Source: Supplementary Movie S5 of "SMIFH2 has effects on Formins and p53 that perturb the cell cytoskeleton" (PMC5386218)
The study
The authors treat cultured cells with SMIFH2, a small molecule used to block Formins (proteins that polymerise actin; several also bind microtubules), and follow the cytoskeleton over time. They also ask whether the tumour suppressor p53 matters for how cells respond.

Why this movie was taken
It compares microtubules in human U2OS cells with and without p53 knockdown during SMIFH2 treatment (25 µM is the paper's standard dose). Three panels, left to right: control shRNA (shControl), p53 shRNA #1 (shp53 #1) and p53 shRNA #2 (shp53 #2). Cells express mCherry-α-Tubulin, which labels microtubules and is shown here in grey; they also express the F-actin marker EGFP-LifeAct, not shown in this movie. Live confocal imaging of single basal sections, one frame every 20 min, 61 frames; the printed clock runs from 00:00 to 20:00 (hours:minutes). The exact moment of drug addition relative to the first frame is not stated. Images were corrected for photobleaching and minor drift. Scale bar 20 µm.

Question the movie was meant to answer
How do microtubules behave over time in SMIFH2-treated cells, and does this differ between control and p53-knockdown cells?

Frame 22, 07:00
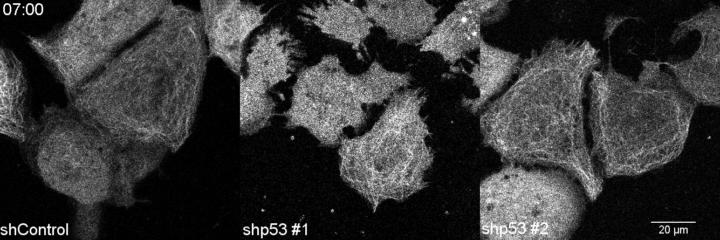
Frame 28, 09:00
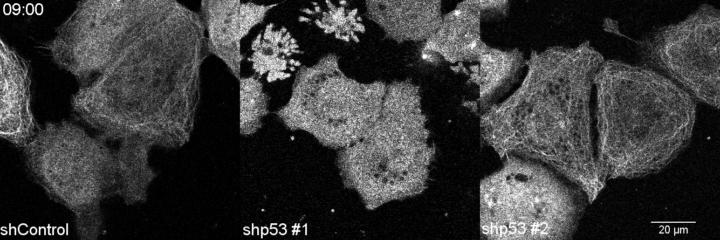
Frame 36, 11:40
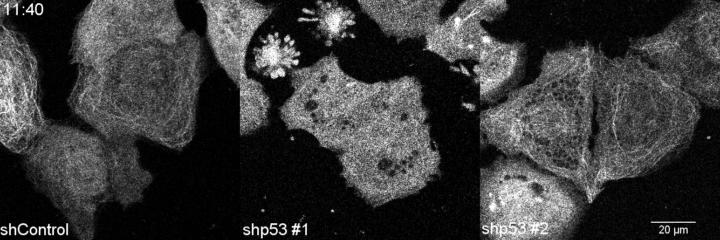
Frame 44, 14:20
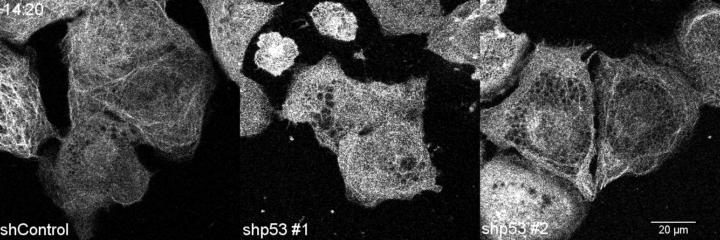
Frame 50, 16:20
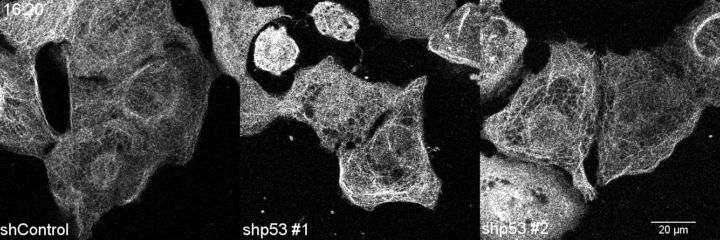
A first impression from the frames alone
Cells collapse into finger-fringed rosettes for hours, then fill out into lobed, vacuolated and finally angular bodies. Seen: radial clefts cut into the edges from about 06:20-07:00. By 08:00-10:40 the cells are bright cores with thick, tubulin-filled, blunt fingers, broader than typical retraction fibres. The fingers shorten slowly. Then both cells become smooth and lobed within a frame or two of each other (13:40-14:20), later show round tubulin-excluding bodies, and the left one turns angular by about 17:40-18:00. They do not visibly fragment. Inference: this may be reversible collapse with partial recovery from a state resembling early death. Sudden rounding of both after a long static phase suggests a shared trigger such as waning drug or detachment. Terminal swelling or blebbing remains possible.

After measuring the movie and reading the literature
Drugged cells shrink into fringed rosettes, partly revive
Two neighbouring cancer cells given a formin-blocking drug pull in to finger-fringed rosettes for about six hours, then fill out partway and almost together; one of the two is still actively remodelling its actin at the end, the other sits nearly still and may be dying.

What cannot be tested comes first. The movies carry no death, DNA or height marker and no washout, so neither early death, its reversal, nor drug decay is shown for these cells.

What is seen: 2 of 2 named cells have diffuse tubulin by 06:00, retract from about 06:40 and become fringed rosettes by 07:40-08:20. LifeAct in the same cells gives the same outlines. The fingers begin as actin-rich retraction fibres and later become blunt and tubulin-filled. That cytoplasm is being held along attached fibres under a raised body is inference from one basal plane.

The phase is not static: fingers keep changing, and both cells sprout actin spikes at frames 39-42, before the upper fills at 41-43 and the left at 43-44. I tested the shared-trigger idea by timing microtubule return in neighbours. All 6 regions, over three panels, cross threshold at frames 41-48. This fits a waning drug, but the rise is large in only 3, small in 2, and fades in 1; in the rosettes' own panel it follows the start of fill-out. Timing does not prove cause, and spread neighbours with diffuse tubulin did not collapse.

Fates differ. The left cell dips, regains LifeAct and ends with lively spikes and ruffles: very probably alive. The upper loses half its LifeAct in two frames, sheds actin stars and then hardly changes; its tubulin is retained and LifeAct later steps up, so death is possible, not established. Partial recovery is therefore 1 of 2, full respreading 0 of 2.

Repeats are thin. The exact rosette recurs in 0 of 2 independent confocal movies. One S1 control cell rounds, holds about 11 h and respreads, but its quick, circular rounding looks mitotic, so I no longer lean on it.

The source's Fig S1A, opened on rechecking, matters more. With SMIFH2 refreshed every two hours, most U2OS cells in view by the third to fifth dose are compact, with diffuse tubulin and sometimes spiky or star-like actin, mostly with unfragmented nuclei. Contraction is thus an ordinary effect of this drug, which weakens the mitotic rival for the rosettes and lowers novelty. The paper infers intracellular breakdown of single doses, and a later review agrees on reversibility.

What remains is a small addition: the actin-to-tubulin finger sequence and split fate in two cells, undescribed in the passages read. I class it as a new case of a known kind.

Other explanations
1) Death in progress: upper cell about 40%, left about 10%. For: LifeAct halves in two frames, shed actin stars, round dark bodies, stillness. Against: tubulin retained, later LifeAct rise; left keeps protruding. 2) Mitotic rounding and exit: about 10% for rosettes, over half for the S1 control cell. For: S1 cell is a near-circle in one frame, holds about 11 h, blebs, respreads. Against for rosettes: ragged slow retraction, broad fingers; compact cells in Fig S1A mostly keep interphase-like nuclei. 3) Height or focus: contributes about 40%, not sole cause; single basal section, sharp neighbours argue against stage drift. 4) Bleaching, display or splice artefact: under 5%; both channels agree, panel LifeAct mean steady at 63-68, saturation under 0.3% in sampled frames.

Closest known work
Nearest, opened: PMC5386218, the source; its Fig S1A shows compact spiky cells in the same drug and line, and its text reports recovery from a single dose. Left as new: the time course in two cells, from actin fibres to tubulin-filled fingers to fill-out, with differing fates. PMC10218792 (opened, passages): SMIFH2 decay in 4-5 h, reversible effects, shrinkage at 40 uM, presumably apoptotic blebs at 6 h in 30 uM. PMC8121067 (opened, passages): myosin and actin-network effects; no matching shape there. Abstracts only: PMC3006339, PMC7614879 (mitotic arrest, retraction fibres), PMC7339229 (blebbing after microtubule loss), PMC6170572 and PMC5655817 (recovery from apoptosis).

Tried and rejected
Rejected: one-channel or bleaching artefact; a static rosette phase; recovery of both cells. p53 dependence is not supported: compact cells occur in Fig S1A U2OS without stated knockdown, but the rosette itself was seen only in shp53 #1, so a p53 effect on it cannot be excluded from 2 cells. Not used: merged left-cell areas; filament index inside rosettes, inflated by finger edges. Not testable: membrane integrity, caspases, cell-cycle stage, height; no DMSO confocal movie.

